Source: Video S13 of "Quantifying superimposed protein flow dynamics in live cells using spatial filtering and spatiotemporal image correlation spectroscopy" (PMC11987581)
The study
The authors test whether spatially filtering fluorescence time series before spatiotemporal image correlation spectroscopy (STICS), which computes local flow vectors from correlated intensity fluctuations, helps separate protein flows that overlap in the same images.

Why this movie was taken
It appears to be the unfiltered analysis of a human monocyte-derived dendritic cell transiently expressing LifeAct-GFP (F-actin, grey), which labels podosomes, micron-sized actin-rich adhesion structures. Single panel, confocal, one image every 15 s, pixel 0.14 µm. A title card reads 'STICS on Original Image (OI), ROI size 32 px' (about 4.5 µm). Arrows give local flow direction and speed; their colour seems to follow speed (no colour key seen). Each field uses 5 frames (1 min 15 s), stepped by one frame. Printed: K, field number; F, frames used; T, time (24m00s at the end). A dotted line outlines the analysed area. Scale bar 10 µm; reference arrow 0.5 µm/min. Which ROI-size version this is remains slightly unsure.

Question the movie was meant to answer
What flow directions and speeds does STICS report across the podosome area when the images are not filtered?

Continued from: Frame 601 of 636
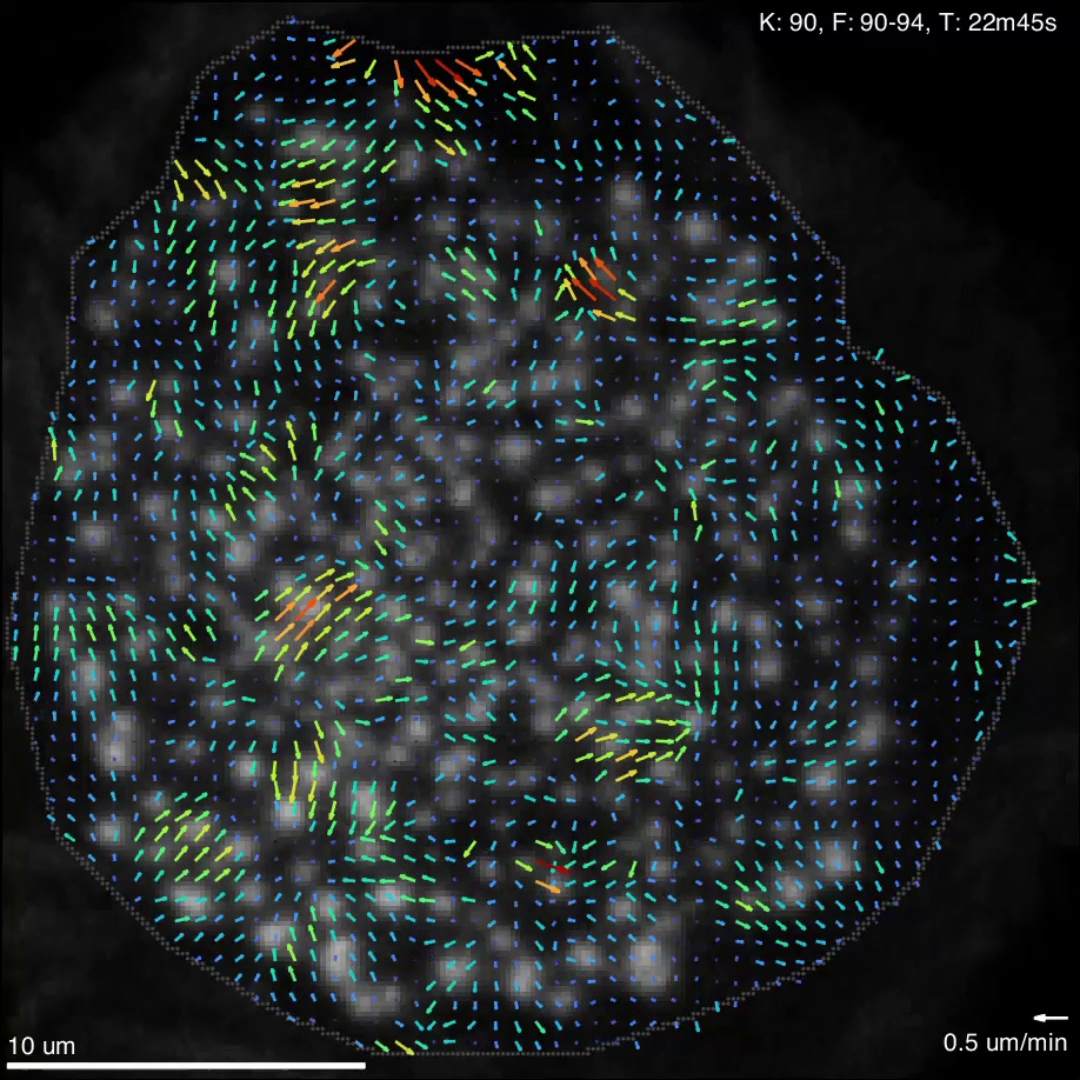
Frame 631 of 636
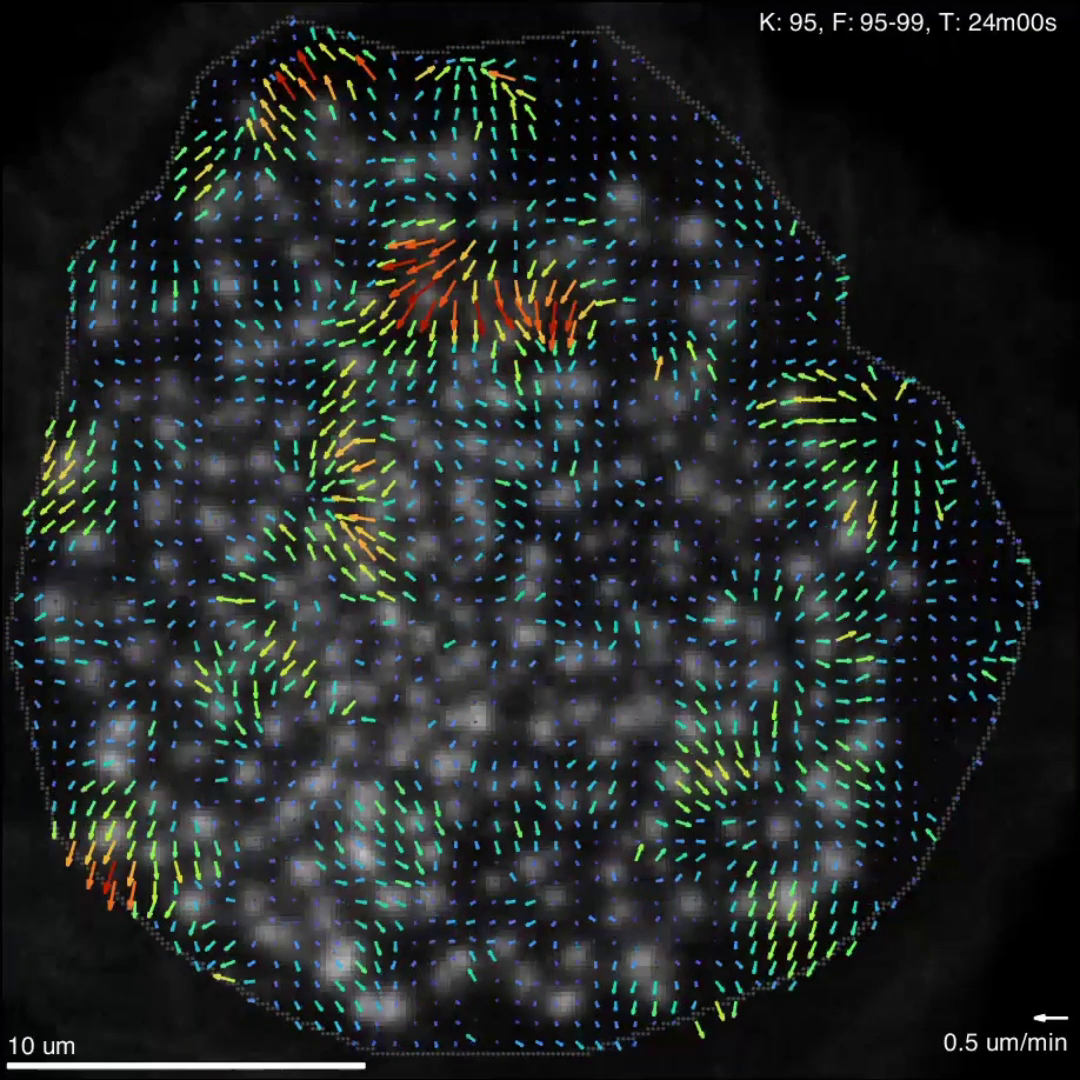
The dendritic cell empties podosomes from the middle of its upper lobe, and apparent flow fans away from the site, in windows sharing no images. There, inward vectors peak around 23 min to 23 min 15 s and meet opposing ones at a dim gap. The fastest motion then shifts sideways and by 24 min points away from an area that has lost about a third of its actin signal. On the upper-right flank, vectors also diverge, but from the dim border just outside the cores; those cores mostly persist, so the loss there is small. Core loss explains the first site best, though network recoil remains possible; at the second, a weakly constrained fit is at least as likely.

At the lower left, outward vectors build to about 0.5 µm/min beside cores that hardly move, so sliding of those cores is unlikely. Deeper inside, the fast patch subsides and separate cores fill the area.

Over 24 min, the podosome cluster has redistributed slowly: its left and lower borders lie 1–2 µm farther out, while its upper border has drawn in by more than 2 µm. Flow patches kept reversing throughout, so turnover, more than steady flow, probably moved those borders. Unfiltered STICS probably blends core turnover with network movement, and these vectors alone cannot separate them.

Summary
The dendritic cell grips its substrate through about 250–270 podosome cores, a number that hardly changes over 24 min while individual cores brighten, fade and are replaced. From other work, Arp2/3-branched actin pushes each core against the membrane, vinculin-bound filaments anchor it, and myosin IIA-bearing filaments link neighbours (PMC6858452). LifeAct-GFP shows cores and network together.

Throughout, patches of apparent flow arose, reversed and faded. On the left flank, flow ran inward at 5 min, turned outward within 45 s, and ran outward again near 17 min. A gap opened above the diffuse zone at about 6 min 30 s and was still dim at 7 min 45 s. Another, right of that zone, opened around 11 min 45 s and refilled by 13 min. The right flank lost about two fifths of its actin by 16 min and regained only part. The left shoulder lost its bright cores by 20 min, as diffuse actin spread across the upper-left lobe, and recovered by 21 min 30 s. The diffuse zone always held some 45–50 separate cores; what faded was the haze between them. The cluster's left and lower borders crept outward by 1–2 µm while its upper border drew in. Core turnover, with some network pulling, explains this best. The dotted outline is the analysed area; the cell's thin border lies beyond it.

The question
The movie answers this partly. Unfiltered STICS reports no common direction. It gives local patches a few micrometres wide that diverge, converge or oppose one another. The median vector is about 0.13 µm/min and the fastest reach about 0.5 µm/min, often near the cluster border or beside core-poor areas. Frames 175, 313, 463 and 631 (5 min, 10 min 45 s, 17 min and 24 min) show this. Windows 60 s or more apart have essentially uncorrelated directions, so any flow lasts no longer than the 75 s window can resolve, and its true lifetime may be shorter. Cores followed from image to image move along the fast vectors at only about a fifth of the reported speed or less. The vectors agree better with where actin is gained and lost (correlation 0.64 for the fastest) than with core movement (0.35), so much of the reported flow is probably turnover. A companion unfiltered series stamps the same images 10 s apart, not 15 s. Earlier work from this group used 15 s (PMC5062568), but if 10 s were right, all speeds would rise by half. Without filtered data, this movie cannot show whether filtering helps.

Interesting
First, vectors fan out where actin is being lost and converge where it is gained: divergence and local intensity change correlate at −0.55, and the link largely disappears when the two are shifted by a few minutes. Lone cores can brighten or dim with little flow. I am confident of the association, less of the cause, because spreading cores would also dim a spot. Applying STICS to simulated stationary, blinking cores would test it.

Second, loss is sometimes paired with gain a few micrometres away, as on the right flank around 7 min 45 s and between the left shoulder and upper-left lobe around 20 min. In dendritic cells, near neighbours are known to oscillate together, and a model with diffusing actin monomers produces such waves (PMC10202956). Confidence that these pairs are such waves is low, because chance pairing is possible. Cross-correlating core intensities over distance and delay, with and without myosin II inhibition, would test it.

Third, the diffuse zone's excess brightness falls from about 1.7 to 1.4 times its surroundings, while its cores stay as many and stand out more. A dense connecting network may be thinning there, or actin may be moving out of a thicker layer. I am confident of the change and unsure of its nature. Super-resolution imaging with vinculin and myosin IIA markers would help distinguish them.

